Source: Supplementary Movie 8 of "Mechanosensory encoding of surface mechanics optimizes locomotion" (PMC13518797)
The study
The authors ask how freely crawling C. elegans interact mechanically with the surface beneath them, and what the gentle touch receptor neurons of the body wall and their ion channel MEC-4 do during locomotion. They combine behaviour tracking, calcium imaging, traction force microscopy and modelling.

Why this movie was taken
It is a representative traction force microscopy recording of one wild-type control animal crawling on a soft polyacrylamide gel (1.25 kPa). Fluorescent microspheres (0.2 µm), placed at the gel surface, mark the substrate; their displacement reports how the gel deforms. Single greyscale panel, epifluorescence with green excitation (555 nm), 20x objective. The worm's silhouette is visible in the same channel. The methods state 8 images per second; the printed clock runs from 0 to 59 s. Scale bar 200 µm. The stage can be moved to follow the worm, so the whole bead field may shift; the authors correct for this using beads far from the animal.

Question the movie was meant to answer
Do the beads near the worm move relative to distant beads as it crawls, and if so where along the body and when?

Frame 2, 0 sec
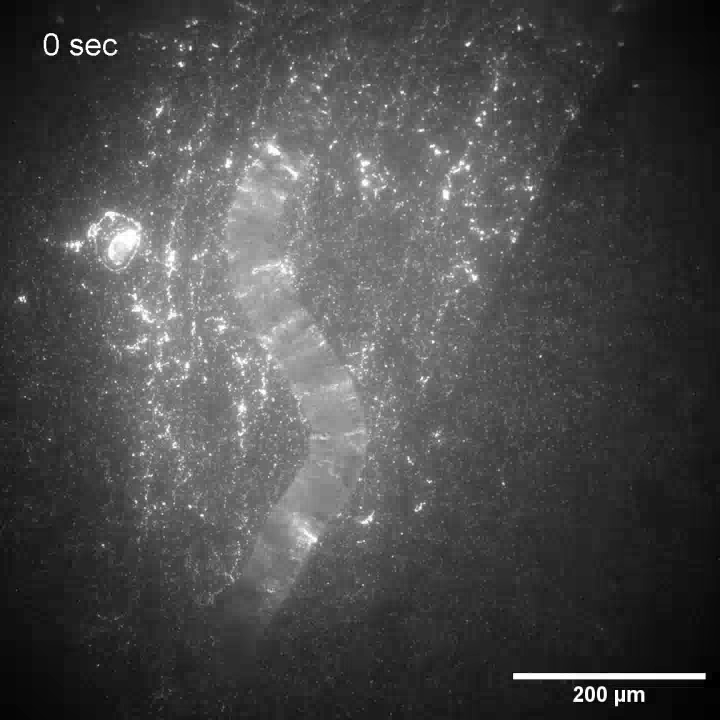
A *C. elegans* crawls by sending waves of dorsal and ventral muscle contraction along its body. The muscles bend a pressurised, cuticle-covered tube, and the cuticle's grip on the surface, greater sideways than lengthwise, turns bending into forward or backward thrust. On a soft gel those reaction forces should strain the substrate, so beads beside the animal should shift and then spring back as it moves on. The gentle touch receptor neurons run their processes lengthwise just beneath the cuticle and carry MEC-4, a sodium-conducting DEG/ENaC channel that in other work opens when the skin is indented. They are not labelled here. A crawling worm lies on its left or right side, so the two flanks seen beside it are probably its dorsal and ventral surfaces, while its gel-facing side carries one of each pair of lateral touch neurons. The experiment asks whether ordinary crawling produces surface forces these neurons could plausibly sense.

The animal now holds a shallow S, with opposite bends in its two halves, so muscle on opposite sides is presumably shortened at each bend. Bright transverse bands cross the body; these are probably bead clumps on the gel, stretched into bands by the cylindrical body lying over them and acting as a lens. Head and tail cannot be told apart with confidence, partly because the lower end fades into dim illumination. Beads surround the animal on both sides, but their clumps and strings reflect uneven deposition as much as any strain. One posture gives neither direction of travel nor gel displacement.

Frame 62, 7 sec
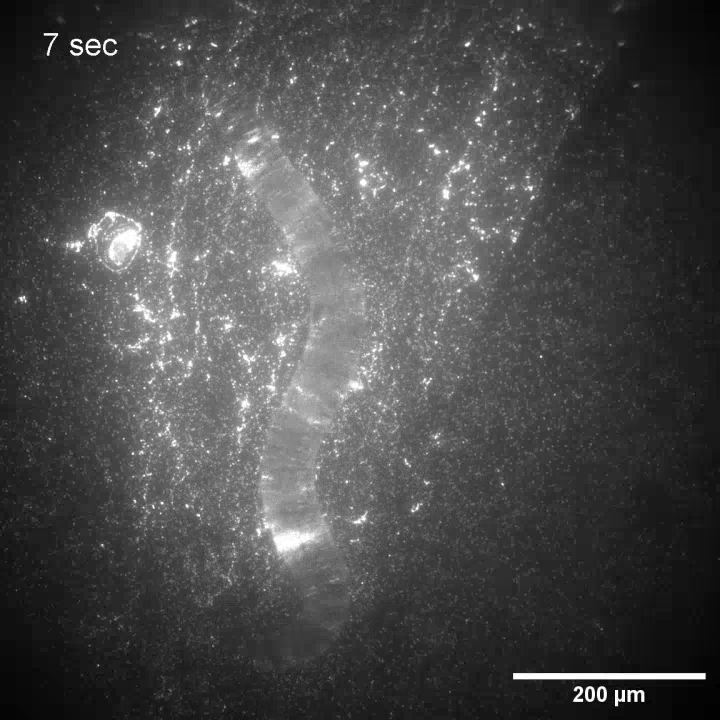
The worm undulates almost in place and briefly runs its wave backwards. Its bends slide along the body toward the dim end for about 2 s, then travel the other way from roughly 2.4 to 4.6 s, by some 120 µm, before turning tailward again, so its posture at 7 s is roughly the reverse of that at 0 s. A backward-running wave is the pattern of a reversal; in other work A-type motor neurons drive it, but nothing here reports them. The better-lit end swings from side to side without clear net progress, which suggests that much of the wave slips instead of producing thrust. The direction of travel remains unresolved.

The gel does respond, and it moves with the body wall on both sides at once. Where the forward half has swung one way, beads beside both flanks have shifted the same way by about 4–8 µm; farther back, where the body has swung the other way, beads on both flanks have shifted oppositely. One flank's beads are therefore pushed outward while the opposite flank's are drawn inward. Shifts fall to about 2–3 µm at 100–140 µm from the midline, and distant beads stay within 1 µm, so this is local strain, not stage movement. The gel is probably dragged by the body lying on it, not just pressed by a bulge.

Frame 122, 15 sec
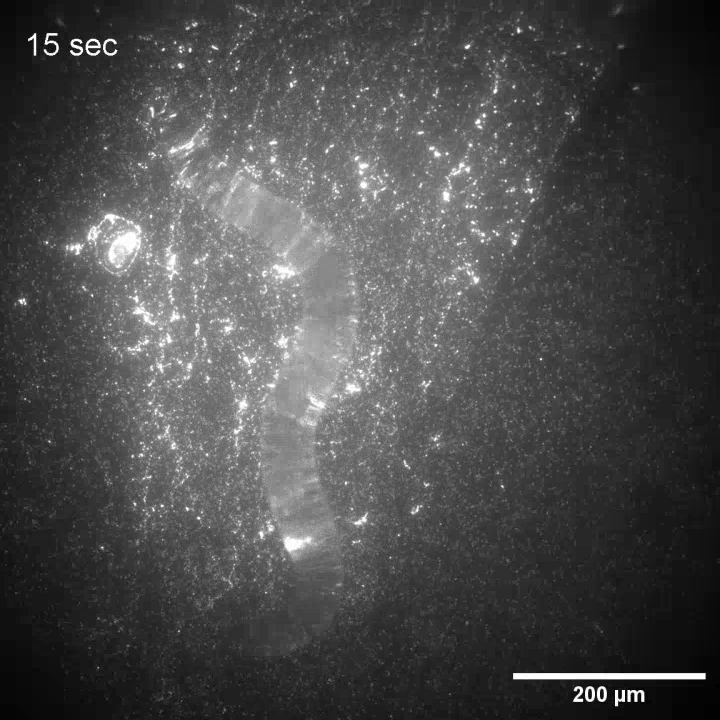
The worm now sustains its wave: bends of alternating sign start near the better-lit end about every 2.5 s and run to the dim end at roughly 70 µm/s, with no clear step back, so a full dorsal–ventral cycle takes about 5 s. Such a wave pushes the animal toward the better-lit end, so this is probably forward crawling, with that strongly swinging end as the head. In other work, B-type motor neurons drive this wave, each body region bending after the one ahead. Yet each bend travels hundreds of micrometres while the body gains almost no ground, so the wave still mostly slips, perhaps because the cuticle grips this soft gel weakly.

The gel is strained and released within the cycle. Beads beside the mid-body shift by about 4–6 µm during each half of this interval, yet end mostly within 1–2 µm of where they stood at 7 s, when the posture was similar, while distant beads hold still. That suggests mostly elastic recoil. Bright bands flare as the body covers fixed clumps, supporting the lensing explanation, so only beads outside its outline report strain reliably.

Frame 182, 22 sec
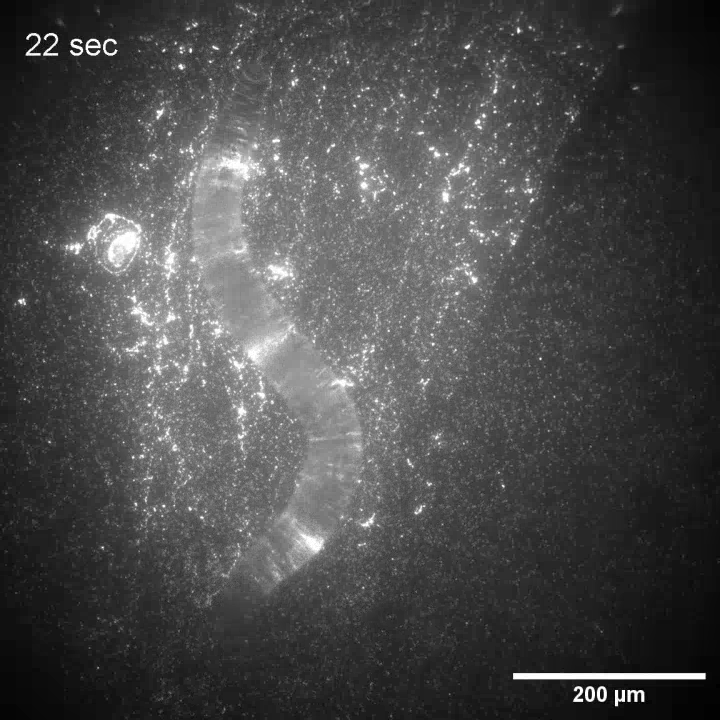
The worm repeats its forward wave with a steady rhythm but still gains almost no ground. It curls its better-lit end, the presumed head, sharply at about 18 s, and the bend formed behind it runs toward the dim end at roughly 70 µm/s. Its posture and position at 20 s nearly match those at 15 s, again one full cycle of about 5 s. The motor rhythm is intact, so poor coupling to the gel probably limits progress.

The gel's strain appears tied to this cycle. Bead clumps beside the mid-body return close to their 15 s positions when the posture recurs, as expected for elastic recoil. By 22 s the rear body bulges sideways, and beads just outside that convex flank have shifted away from the animal by about 4–6 µm, less so farther out, while distant clumps hold still. Beads on the opposite, concave flank have shifted the same way, that is, toward the animal. The body therefore probably drags the gel surface sideways with it, pushing ahead and pulling behind. If so, the skin pressed on the gel feels an opposing shear; because the worm lies on its side, that skin probably overlies the lateral touch neurons of one side.

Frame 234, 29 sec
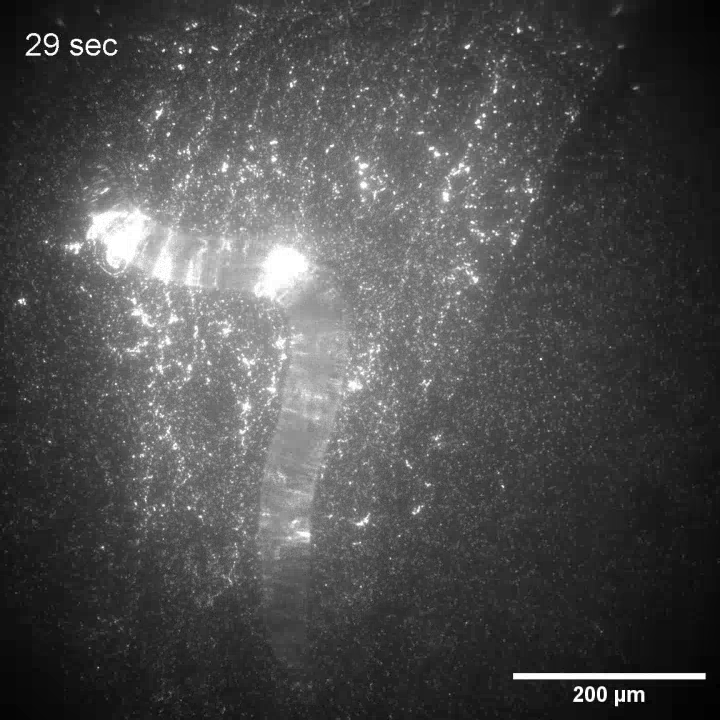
The worm breaks its steady rhythm with a much deeper bend of the presumed head. This end swings over at about 24 s, forms a hook by 25 s and sweeps across the bead-coated object beside it by 28–29 s, while the body behind nearly straightens. The deep bend still moves tailward, but more slowly than the earlier waves. This is probably a steering bend, which in other work needs head motor neurons such as SMD; a response to poor thrust is possible but untested. Forward progress remains unclear, because the dim end slides away from the hook as the body straightens.

As the rear bulge leaves, beads outside that flank recoil toward the animal, about 5 µm nearby and 3 µm farther out, supporting the earlier outward push. A clump beside the mid-body instead lies some 10 µm farther outward as the flank swings in, although its first position was partly covered. Distant beads hold still, so the load seems to follow the moving body wall.

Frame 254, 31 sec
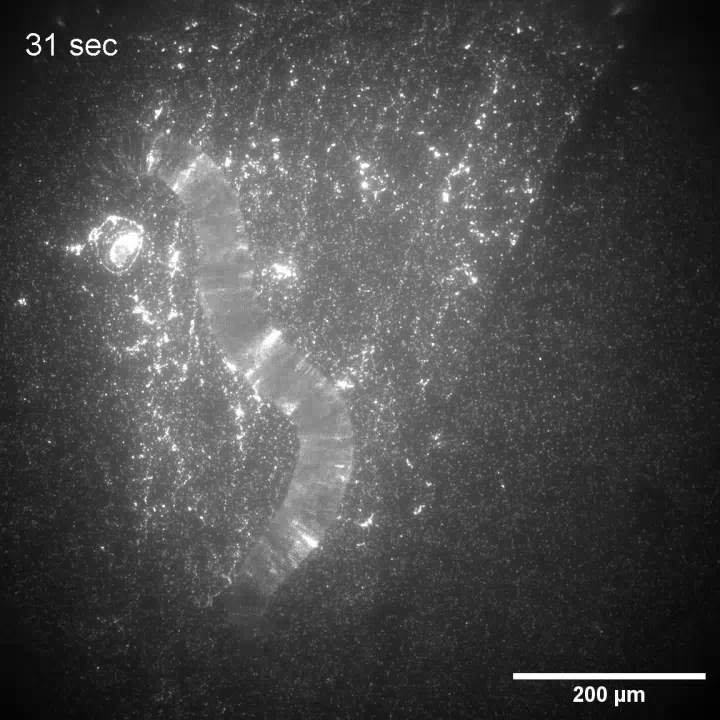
The worm unwinds its hook and passes it tailward. The presumed head end swings off the bead-coated object, which stays fixed in place, and forms a bend of opposite sign. The deep bend behind it runs down the body at roughly 50 µm/s, faster than while the hook was held though not clearly as fast as the earlier waves, so the slowing was temporary and the body motor circuit probably stayed engaged. The tail end draws in as the S re-forms, so net advance is still unproven.

The gel load travels with this bend. As the convex flank passes the mid-body clump and curves away, that clump recoils about 8–10 µm toward the animal, reversing its earlier outward shift. On the opposite flank of the same region, beads shift about 5–7 µm outward and tailward. Farther back, where the bulge has arrived, beads beside it move about 3–6 µm outward. Distant beads hold still. In each region the beads on both flanks follow the sideways swing of the body between them. These flanks are probably dorsal and ventral, so the load alternates between dorsal and ventral directions, not between left and right touch neurons; the lateral processes on the gel-facing side would instead be sheared back and forth.

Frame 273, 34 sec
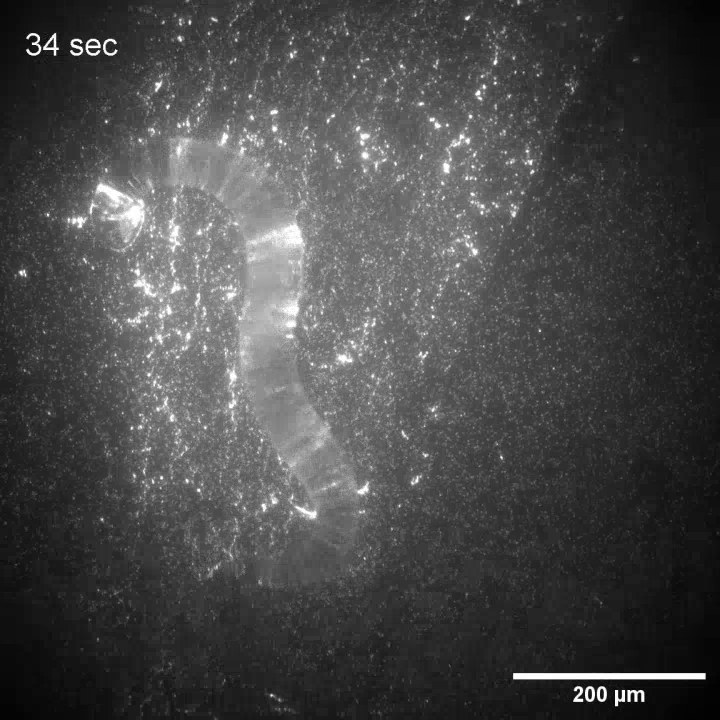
The worm forms another deep bend behind the presumed head, and this end sweeps back over the bead-coated object by about 33–34 s. Body-wall muscle along the inner curve has presumably shortened strongly, but a repeat steering bend and a touch response would look alike here. The rear bend still travels tailward, at roughly 40–50 µm/s, so the body wave continues. A uniform bead shift of about 29 µm near the end is stage movement; allowing for it, net advance remains unclear.

The gel again yields locally, and the sign of the shift alternates along the body. At the forward body, beads on the far flank from the object move about 5–6 µm outward as that flank approaches, and beads on the object's side are drawn a few micrometres toward the animal. One clump stretches into a band once covered, supporting lensing. Behind this, at the mid-body, both signs reverse: a bead chain on the object's side moves about 6–7 µm outward, while beads on the far side move up to about 6 µm toward the animal. Beads beside the tail bulge shift outward by only about 1–3 µm, so convexity alone may not set the load; the direction and extent of wall motion probably matter more.

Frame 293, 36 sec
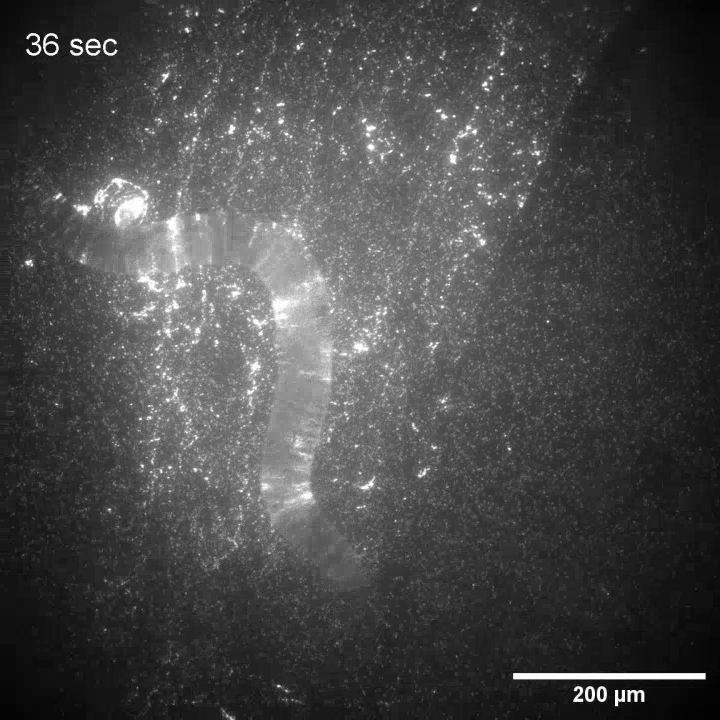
The worm carries its steering bend into the body wave instead of stopping at the bead-coated object. The presumed head sweeps across it and emerges on the far side, so any touch there brings no visible reversal. The bulges behind it run tailward at roughly 35–45 µm/s, and the tail curl uncoils to the opposite side, as expected if B-type motor neurons pass curvature along. Yet the anterior body slides some 80 µm sideways and tailward, without clear advance, so much of the wave still slips.

After subtracting a uniform shift of about 11 µm, probably stage or image drift, beads move with the flanks. As the mid-body swings away from the object's side, the chain there moves about 10 µm, locally up to 13 µm, toward the animal, more than its earlier outward push. Opposite, the arriving bulge shifts beads about 8 µm outward in the same direction. Simple release of an earlier push would not need to carry the chain so far, so the gel is probably dragged inward behind the moving body as well as pushed ahead of it. Beside the departed tail bulge, beads move some 5–8 µm back toward the animal.

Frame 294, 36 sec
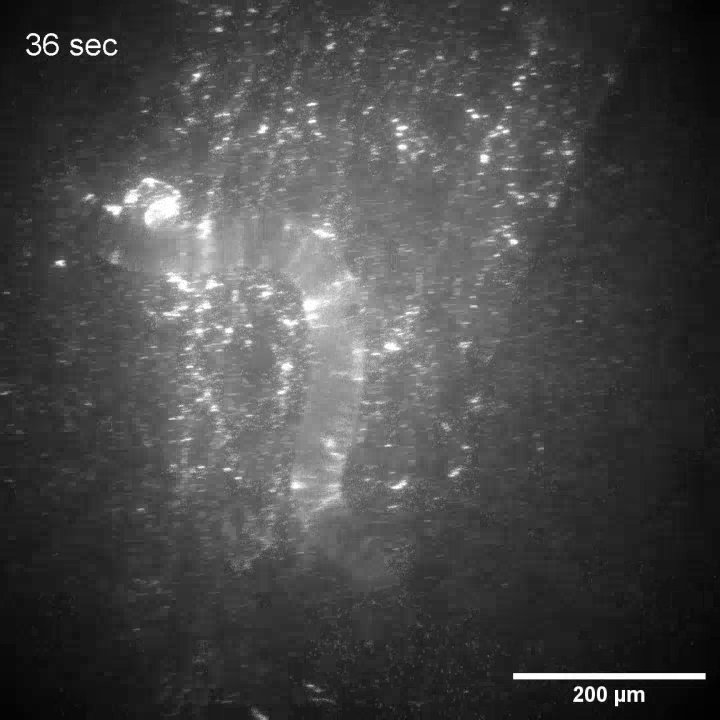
The worm does not visibly change posture within this fraction of a second: its hooked anterior, mid-body curve and tail bend keep the same shape. That is expected if only a frame or so has passed, since a wave travelling at roughly 50 µm/s would cover only about 6 µm in an eighth of a second.

The gel shows no new strain that can be attributed to the animal. Beads beside the flanks, distant beads, the bead-coated object and the body all shift about 32 µm in the same direction, so this is stage movement rather than crawling or traction. Beads smear along that direction during the exposure, which would hide local displacements of a few micrometres.

The worm therefore gains no measurable ground relative to the gel here, and whether the anterior flanks are still loading the substrate must be judged after the stage settles.

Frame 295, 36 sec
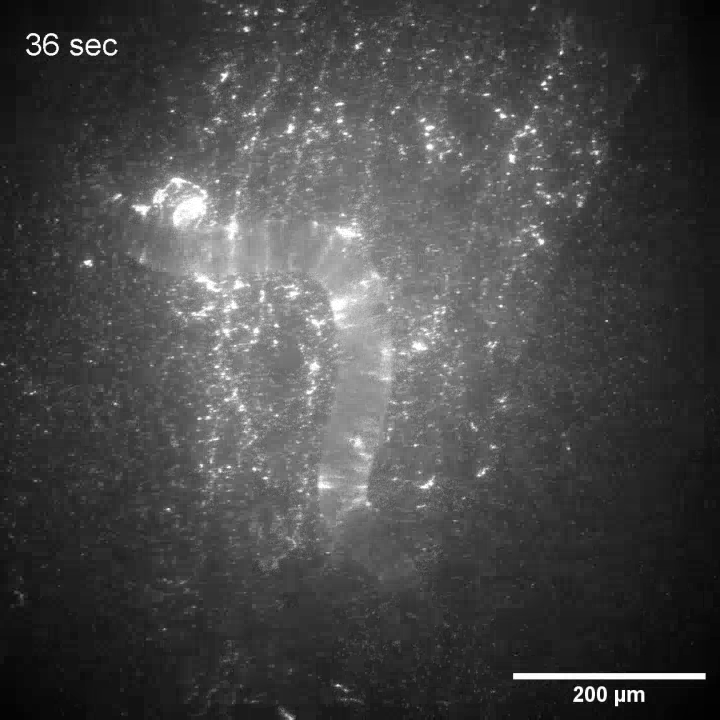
The worm again makes no visible change in posture: its presumed head stays against the bead-coated object, and the anterior hook, straight mid-body and dim tail bend keep their shapes. The body, its flanking beads and distant beads all shift together by about 28 µm, so this is more stage movement, not thrust.

Beads smear less now, and those inside the hook and beside the mid-body keep their spacing from distant beads to within about 2 µm. The gel therefore neither recoils nor yields further here. That fits an elastic substrate whose load moves only when the body wave does, although an unchanged strain cannot be told from none without a relaxed reference.

This matters for the touch neurons: in other work, MEC-4 currents respond mainly to the onset and removal of indentation and adapt quickly. If crawling does activate these cells, the travelling bends are probably a stronger stimulus than a briefly held posture like this one.

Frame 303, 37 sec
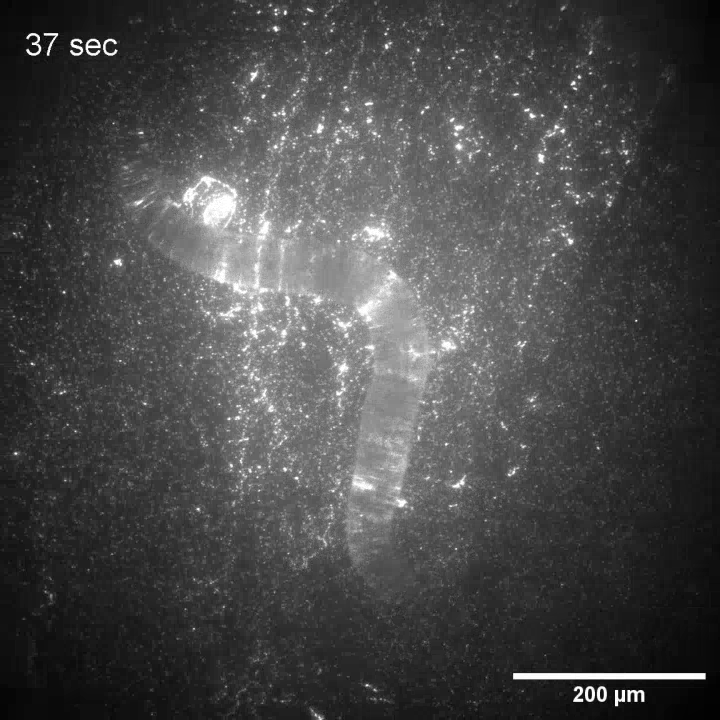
The worm carries its wave on through the steering bend, which confirms that the unchanged posture just before reflected only the very short interval. Over about 1 s the hook opens and travels roughly 30 µm tailward, the rear bulge moves a similar distance, and the tail curl straightens, as expected if the motor circuit keeps passing curvature back. The presumed head turns toward the far side of the bead-coated object, where a fan of streaks is probably beads lensed through its narrow tip. It shows no withdrawal. The anterior body slides sideways into the hook's inner side, so thrust is still partly lost to slip.

After subtracting a uniform stage shift of about 31 µm, the gel yields weakly but in order. Beads on the inner side of the hook, where the anterior body slides in, shift about 2–3 µm outward as a group. Beside the rear body they shift about 2 µm toward the far side on both flanks. A clump beside the convex mid-body flank stays put within 2 µm although that flank closes about 13 µm onto it, as expected where neighbouring regions pull the gel in opposite directions. The strain is thus small because little time has passed and the body moved little; it does not show patchy gliding.

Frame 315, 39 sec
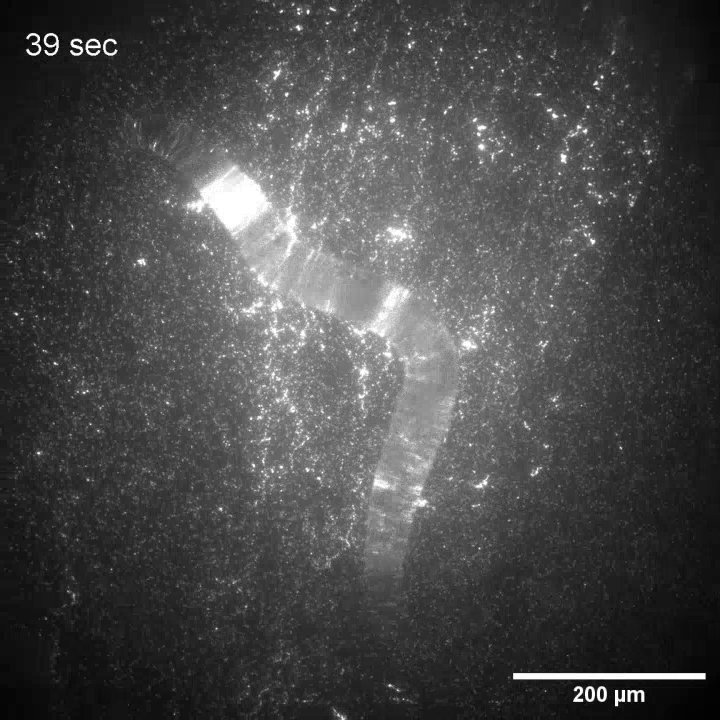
The worm opens its steering bend and passes the curvature on toward the tail. The bend behind the anterior body travels about 25–40 µm in 1.5 s, slower than most earlier waves, while the tail curl straightens. Muscle on the inner side of the anterior hook is probably relaxing as the opposite side shortens. The presumed head points past the bead-coated object, and the body behind it swings fully over the object late in the interval, without a visible reversal. The object flares because the body now lenses it. Both ends extend as the body straightens, so net advance is still unproven.

After a uniform stage shift of about 24 µm, the gel moves with the swinging body. Ahead of the anterior flank that sweeps across the object, beads shift about 3–5 µm outward, and beads behind the opposite flank follow inward by up to about 4 µm. At the bend itself the signs reverse: beads on its inner side shift about 4–6 µm outward and tailward, while those on its outer side move up to about 4 µm toward the animal. Distant beads hold within 1 µm. The gel therefore does store strain here, so this slower wave still shears the skin lying on it.

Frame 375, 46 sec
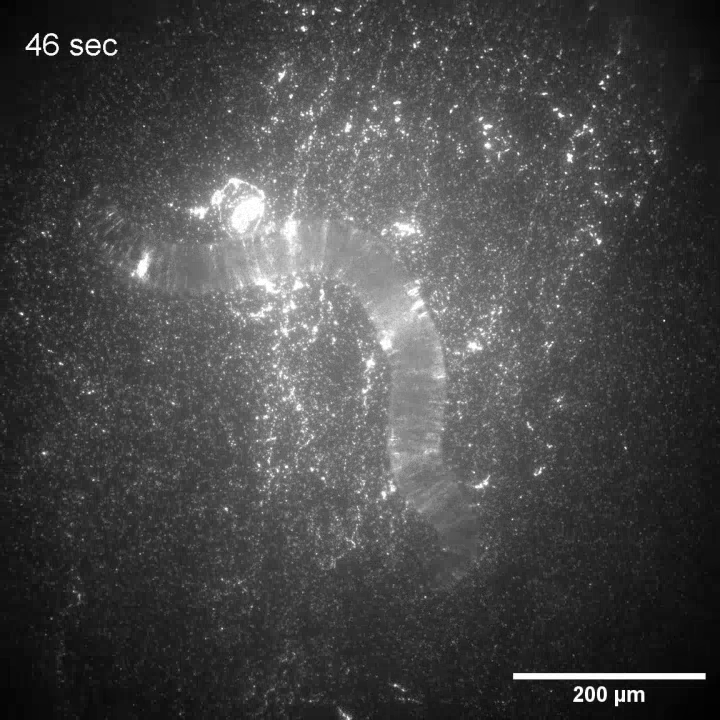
The worm makes another deep head bend and passes it back in a slower wave. The presumed head hooks around the bead-coated object by about 41 s, sweeps over it at 43–44 s and extends past its other side by 46 s, with no visible reversal. The rear bend runs tailward at roughly 50 µm/s at first; the head bend that follows advances at only about 20 µm/s while the tail stays curled, before the tail uncoils to the opposite side. Motor drive or resistance may have changed. Net advance is small, though the tail end now lies some tens of micrometres nearer the head side than in the first 20 s.

The gel strain turns over with this bend. Until about 42 s, beads on the object's side of the mid-body shift several micrometres outward as the flank presses in, while beads on the opposite flank follow inward. From 43 to 46 s the body swings back, and both reverse: the object-side beads are drawn about 6 µm toward the animal and the far-side beads are pushed about 6 µm outward. Under the anterior flank that swings down inside the hook, beads shift about 4 µm outward. The direction of sideways sweep, including by a concave flank, therefore predicts the gel's motion better than convexity alone, and the gel-facing skin is probably sheared first one way and then the other.

